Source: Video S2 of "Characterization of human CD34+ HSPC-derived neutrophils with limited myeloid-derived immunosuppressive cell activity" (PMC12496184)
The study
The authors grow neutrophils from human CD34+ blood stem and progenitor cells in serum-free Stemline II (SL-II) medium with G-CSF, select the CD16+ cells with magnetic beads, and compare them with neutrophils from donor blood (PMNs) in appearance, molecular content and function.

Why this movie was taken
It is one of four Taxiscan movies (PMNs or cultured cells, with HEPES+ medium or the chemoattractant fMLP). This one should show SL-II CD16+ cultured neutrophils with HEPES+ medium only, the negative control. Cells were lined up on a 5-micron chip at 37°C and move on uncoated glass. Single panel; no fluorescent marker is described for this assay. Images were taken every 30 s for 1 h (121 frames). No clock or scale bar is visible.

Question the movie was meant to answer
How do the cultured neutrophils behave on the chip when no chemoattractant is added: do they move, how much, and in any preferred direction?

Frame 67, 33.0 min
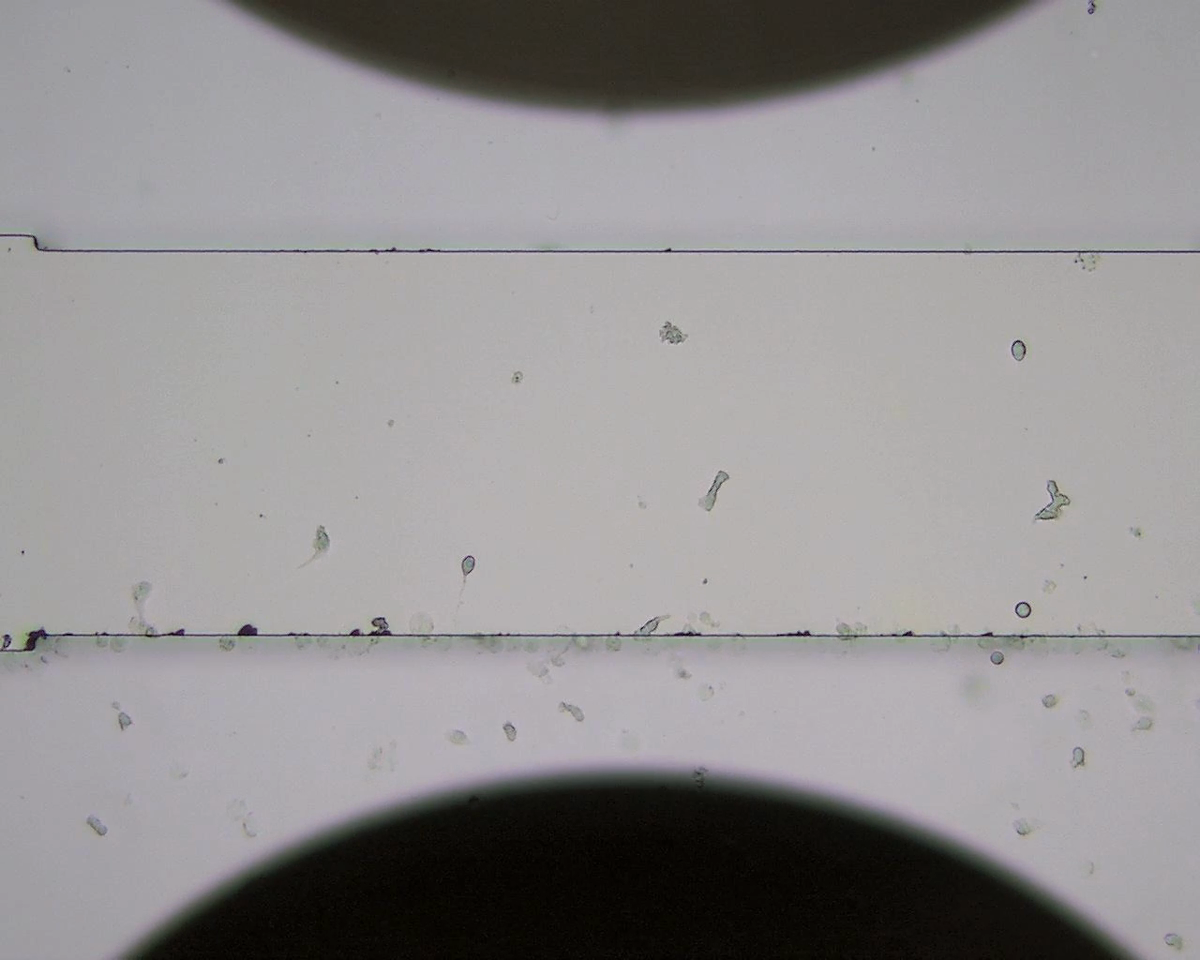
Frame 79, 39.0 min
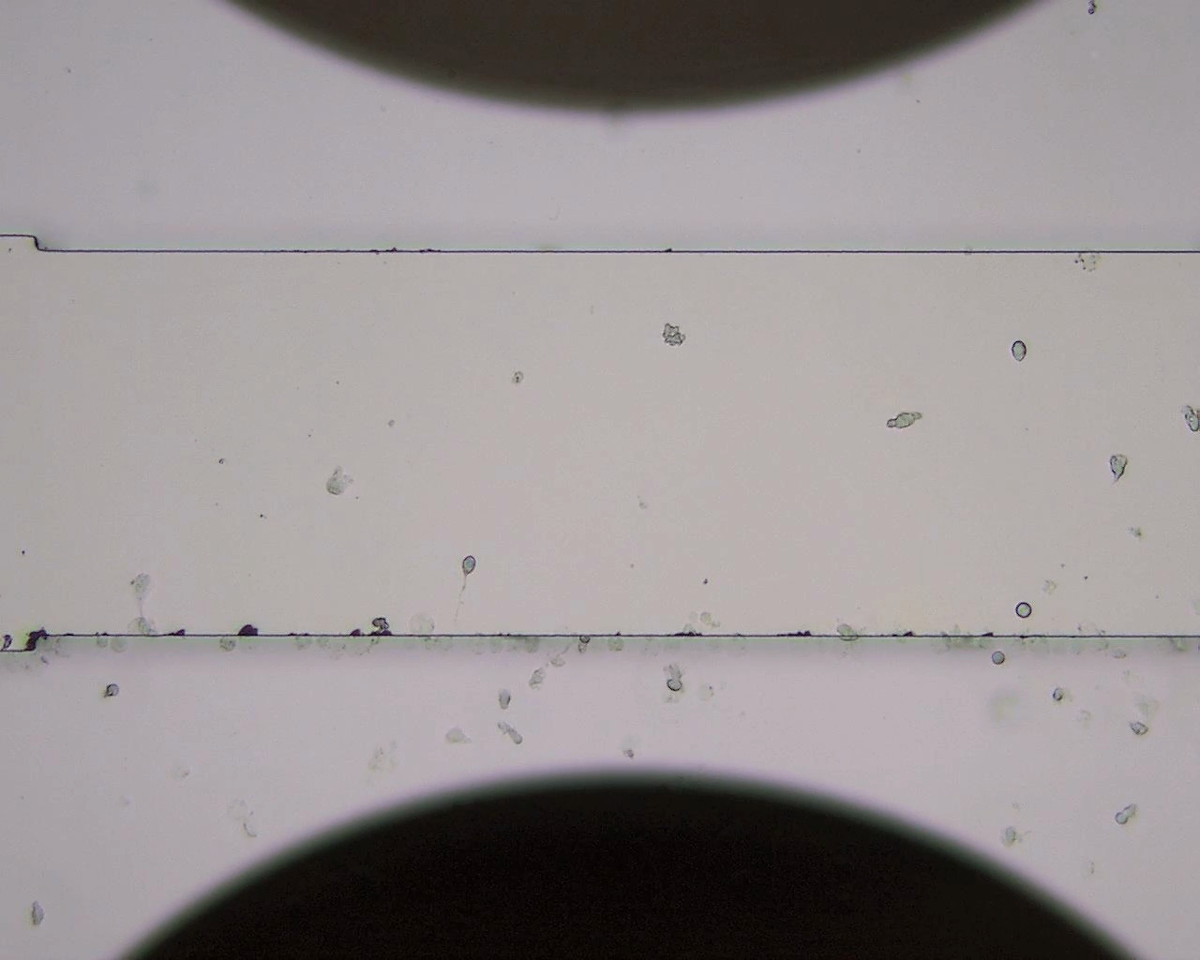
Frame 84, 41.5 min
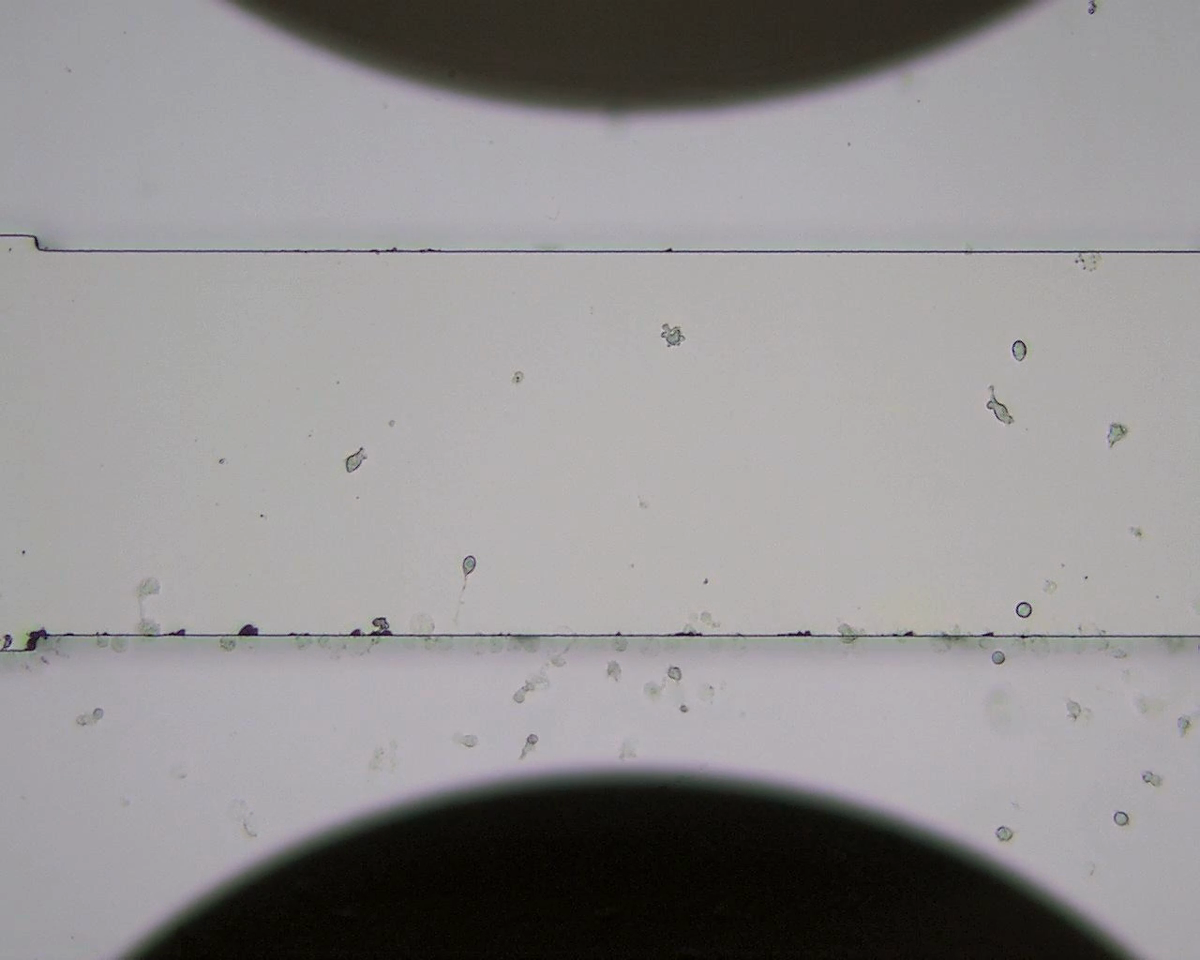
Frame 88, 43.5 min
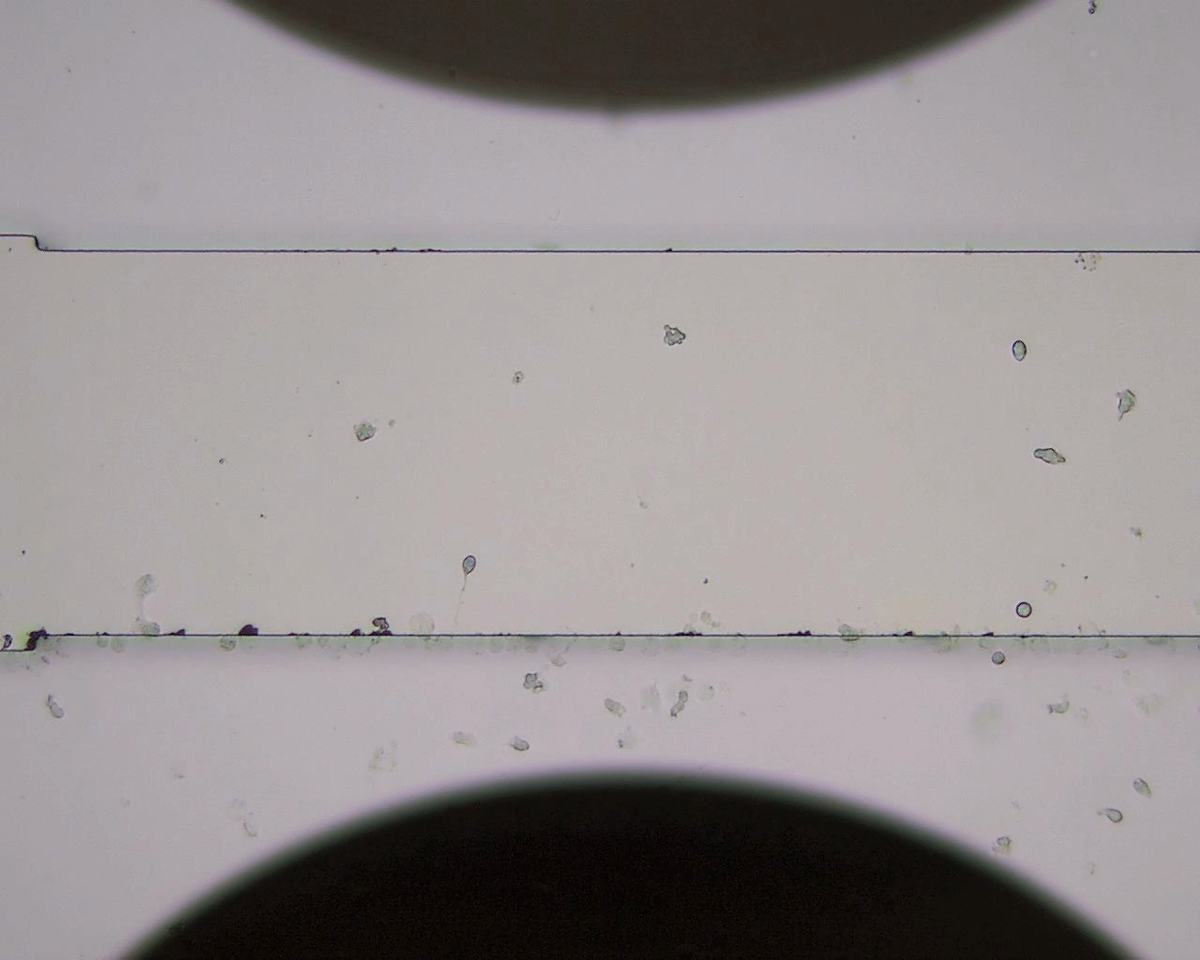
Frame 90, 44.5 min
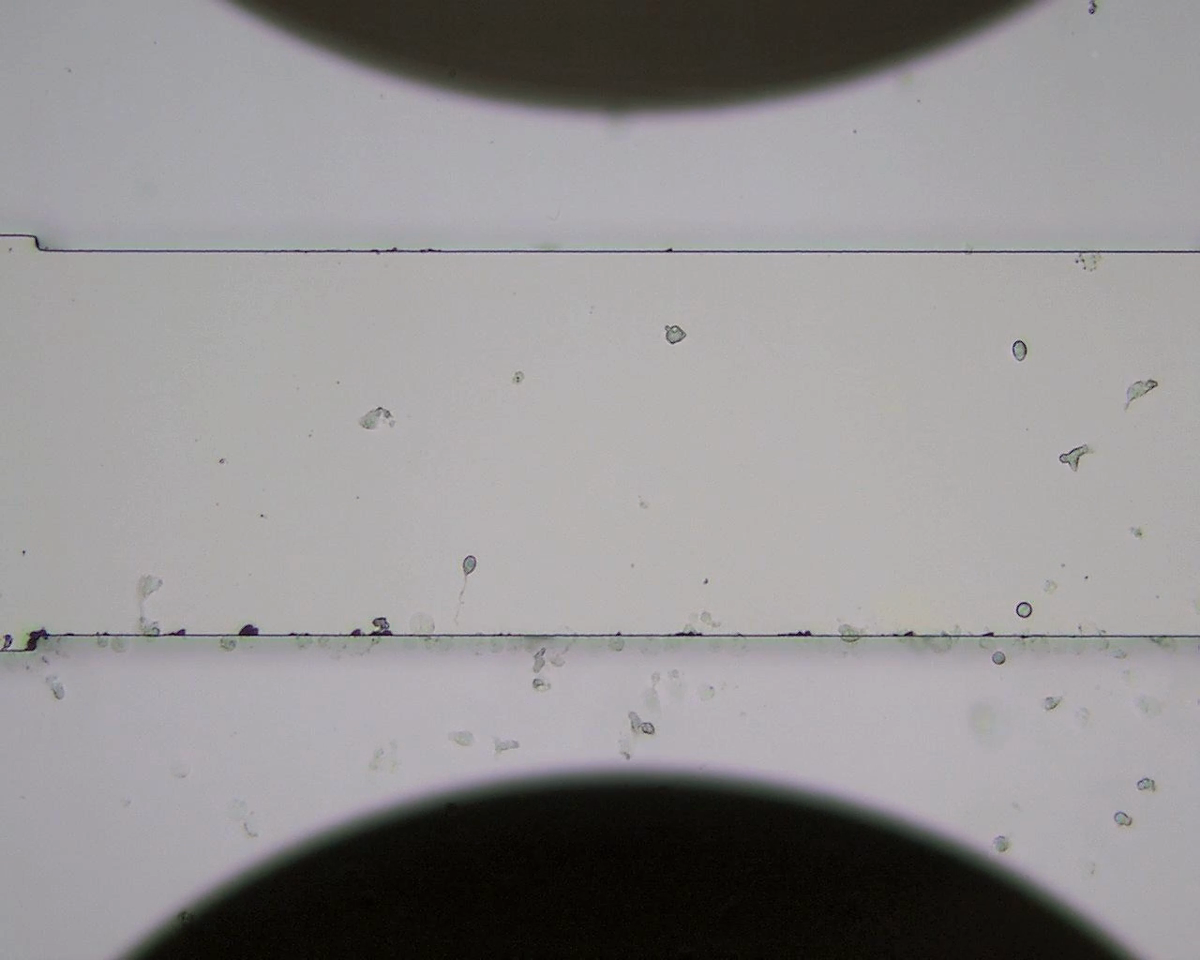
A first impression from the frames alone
A competent crawler stops, buds lobes for many minutes, then becomes a smooth round body like the static terrace cells. Seen: this cell crosses much of the terrace, stalls by about 29 min, changes small lobes all round its outline in place, and is smoothly round by about 45-46.5 min, staying so to the end. By then it looks much like the round bodies present on the terrace from 0 min. Inference: some static round cells may be former crawlers that lost polarity or died, not only cells carried in at loading. Long blebbing followed by smooth rounding could be death, loss of membrane-cortex attachment under confinement, or a non-adhesive quiescent state. The smooth outline without visible fragmentation is not textbook apoptosis, so the route is open.

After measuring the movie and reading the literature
A crawling neutrophil blebs, then turns smoothly round
One lab-grown human neutrophil crawled part of the way across a glass chip, stopped, pushed out small bumps all round its edge for about 16 minutes and then became a still, smooth round body; whether it died is unknown, and at least four blood neutrophils in the matching control turned round and later crawled again.

Whether the focal cell died cannot be settled: no viability, DNA, caspase or actin signal exists, and only 14 min of the round state were filmed. The event itself is real. One cultured neutrophil in the buffer-only movie crawls 262 px in about 14 min, stops near 28 min and stays within 6 px for 16 min while lobes come and go round its outline. Between 44 and 47 min the lobes vanish and it becomes a smooth, still disc, circularity 0.98, to the end. The track has no gap or large jump, so this is one cell.

So 1 round body of the main-movie terrace has a crawling history. For the other 2, already still at frame 1, history is unknown. In the blood-neutrophil buffer movie crawlers also become round, which supports the reader's idea that some round bodies are former crawlers.

The same movie weakens the death reading. Four eye-checked round blood neutrophils crawl again, one after about 27 min of roundness. Others do not: one rounds near frame 39 and is round at frame 121, one is round all hour. Roundness thus does not tell death from rest.

The route differs. The blood neutrophils viewed round within a few frames; the focal cell spends 16 min with many lobes. A second cultured cell, with fMLP, goes from multi-lobed at frames 1-13 through angular to round by about 20-30 and is round at 90, but its earlier crawling was not recorded. A third cultured cell rounds from two or three lobes within about 4 min, so the long stage is not general. Four stationary rough tracks in the blood-cell movie were not inspected, so the route is not shown to be specific to cultured cells. I confirmed no revival of a cultured round cell, but several track displacements in the crowded fMLP movie were not checked.

I put a terminal change at about 45% and reversible rest at about 40%. Interior movement was higher in the focal cell than in static bodies, which goes against death if read at face value, but the measure failed to separate reviving from lasting round blood cells. The 23% smaller outline partly reflects loss of lobes.

In the source paper I viewed Figure 3 and read the text and supplement by keyword; none of these describes the event. The nearest opened paper, PMC6805013, shows bleb-based polarity in confined neutrophil-like cells. What remains is one complete sequence and one partial repeat, a new case of a known kind. The practical lesson: roundness in this assay should not be scored as death without a dye and a track.

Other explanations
1) Reversible quiescent rounding, about 40%. For: in mmc7 four eye-checked round PMNs crawl again: x934 y489, round about frames 44-99, crawling by 103; x810 y564, round at 39-41 and 45, crawling from 47; two of a pair, leaving at about 48-53, the upper after about 15 min of roundness. Against: these PMNs are a different cell source and show no long lobed stage; not all PMNs revive: x737 y434 rounds near frame 39 and is still round at 121, and x774 y502 is round all hour. 2) Confinement-driven membrane-cortex detachment as cause, about 10%: known in confined neutrophils, but neighbours in the same gap keep crawling and gap height was not varied. 3) Early NETosis or lytic death, about 5%: no swelling or ghosting seen, no DNA dye. 4) Cell swap, below 1%: unbroken track. 5) Static terrace bodies as cells loaded dead: not testable for the 2 in this movie.

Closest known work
Nearest opened: PMC6805013, neutrophil-like HL-60 cells in chambers under 5 µm; same: blebs under confinement; differs: in WAVE-null cells blebs sustain polarity and movement, and no arrest with lasting rounding appears in the passages read. Also opened: PMC12140350, primary neutrophils with productive frontal blebs at a soft barrier. Not opened, abstract only: PMC2363987, medulloblastoma apoptosis with blebbing, then a stage that has ceased blebbing and shrunk, the same order of events in another cell; PMC12384366, HeLa apoptosis with contraction and blebbing; PMC5105078, neutrophil apoptosis in zebrafish. Search results only: PMC6138659, PMC7502743, NETosis. What is left as new: the filmed order crawl, stop, bleb, round in one CD34-derived neutrophil without chemoattractant. The searches cover only openly licensed papers.

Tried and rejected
First segmentations missed the cell; redone in a check. A check printed nothing. PMN track x173 y528, '229 px revival', was an identity swap with a passing crawler; not counted. Other automatic post-round displacements (mmc7 x1154, 76 px; mmc10 x271, 104 px; x268, 50 px; x308, 33 px) were not identity-checked one by one; they are counted neither as revivals nor as proof that none occurred. Automatic 'stationary and rough' tracks: 5 in mmc7, of which only x426 was viewed (merged touching cells), so a blebbing PMN is not excluded; in mmc10 the one viewed was debris. A cultured mmc10 cell went from 2-3 lobes to round within about 4 min, so a long lobed stage is not general among cultured cells. Interior motion failed as a viability test: a reviving PMN (x937) gave 5.5, but a PMN that stayed round gave 5.9 and 4.6 in two stretches, and others 3.5-5.0.

